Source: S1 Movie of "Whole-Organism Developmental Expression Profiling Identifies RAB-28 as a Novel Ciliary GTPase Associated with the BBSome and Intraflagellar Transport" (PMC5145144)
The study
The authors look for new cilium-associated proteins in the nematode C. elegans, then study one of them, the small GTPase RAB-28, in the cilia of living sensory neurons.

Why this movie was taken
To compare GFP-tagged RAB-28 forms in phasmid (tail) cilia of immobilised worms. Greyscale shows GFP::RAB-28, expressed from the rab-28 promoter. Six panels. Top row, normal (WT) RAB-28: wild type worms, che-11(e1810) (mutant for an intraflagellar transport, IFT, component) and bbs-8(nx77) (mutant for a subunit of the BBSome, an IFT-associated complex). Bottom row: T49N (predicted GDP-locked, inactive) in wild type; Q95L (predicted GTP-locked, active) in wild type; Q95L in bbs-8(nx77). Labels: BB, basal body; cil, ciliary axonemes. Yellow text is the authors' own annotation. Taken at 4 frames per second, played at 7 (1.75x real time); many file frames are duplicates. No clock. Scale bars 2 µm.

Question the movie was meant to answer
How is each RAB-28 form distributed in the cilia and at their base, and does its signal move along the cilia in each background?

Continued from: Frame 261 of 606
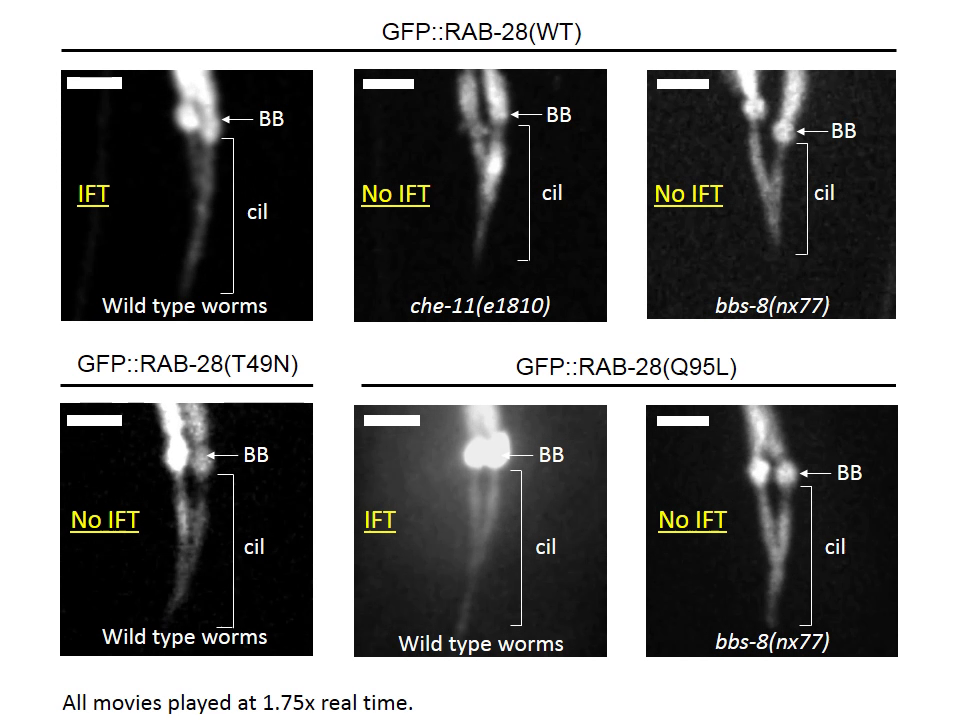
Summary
Phasmid neurons deliver RAB-28 to the end of the dendrite, and from there it enters the axonemes. From other work, IFT trains carry cargo outward and back, and the BBSome links membrane proteins to them. At frame 1 every RAB-28 form occupied dendrite ending, base and axoneme; active RAB-28 (Q95L) in wild type had the strongest base over the faintest axonemes. Between frames 1 and 225, about 13 s of real time, RAB-28 moved in both wild-type panels marked "IFT". Normal RAB-28 sent beads outward at about 0.8 µm/s (most clearly frames 5–65). A distal Q95L bead crept about 1.7 µm toward the base at about 0.3 µm/s (frames 31–135), and other Q95L patches moved outward at about 0.3–0.6 µm/s (frames 65–83, 135–183 and 191–213). The Q95L signal faded in base, shaft and haze together, most likely by bleaching. The che-11 cilium kept a bright accumulation in the proximal half of one axoneme, consistent with stalled material, and T49N and both bbs-8 cilia showed only local flicker. The clip restarts near frame 226 and again near frame 451, so the rest of the file repeats the same images.

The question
The movie answers both parts. For distribution, Q95L in wild type concentrates at the base over faint axonemes, and the dendrite behind it becomes clearly dimmer than the base once saturation eases (frames 97–221). In bbs-8 its bases are smaller and its axonemes relatively brighter. Later work likewise reports that Q95L loses its periciliary enrichment and IFT movement in BBSome mutants (PMC7043889); in this panel some brightness remains at the bases. T49N fills axonemes, and normal RAB-28 accumulates in che-11.

For movement, normal RAB-28 travels outward at the speed of IFT trains, and Q95L moves in both directions, with its clearest inward run slower than usual retrograde trains (about 1.1–1.3 µm/s, PMC3112216). Inward movement of normal RAB-28 was not resolved. No comparable movement appears in che-11, bbs-8 or T49N cilia. A bead as strong as the wild-type one should have been detectable there, only marginally so in one T49N axoneme; fainter beads could be missed. Display scaling and one worm per panel limit these comparisons.

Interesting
First, the inward Q95L bead keeps a nearly constant speed of about 0.3 µm/s for some 6 s (frames 31–135), far slower than dynein-driven trains. Active RAB-28 may stay bound to the ciliary membrane and be only loosely coupled to returning trains. Confidence is high for the movement and low for the cause. Two-colour imaging with a tagged IFT-dynein subunit would show whether the bead travels with trains.

Second, Q95L stays much brighter at the base than in the adjoining dendrite once saturation eases (frames 97–221), and one base carries a projection toward the dendrite. Active RAB-28 may bind a distinct periciliary membrane domain. Confidence is moderate for the enrichment and low for the projection's meaning. Co-imaging with transition-zone and periciliary markers, without saturation, would test this.

Third, normal RAB-28 forms a persistent swelling in che-11 but not in bbs-8. IFT-A loss may trap it while BBSome loss uncouples it from trains. Confidence is moderate for the difference and low for the mechanism. Photobleaching the swelling, alongside a tagged IFT protein and a bbs-8; che-11 double mutant, would test whether the pool exchanges and needs the BBSome.

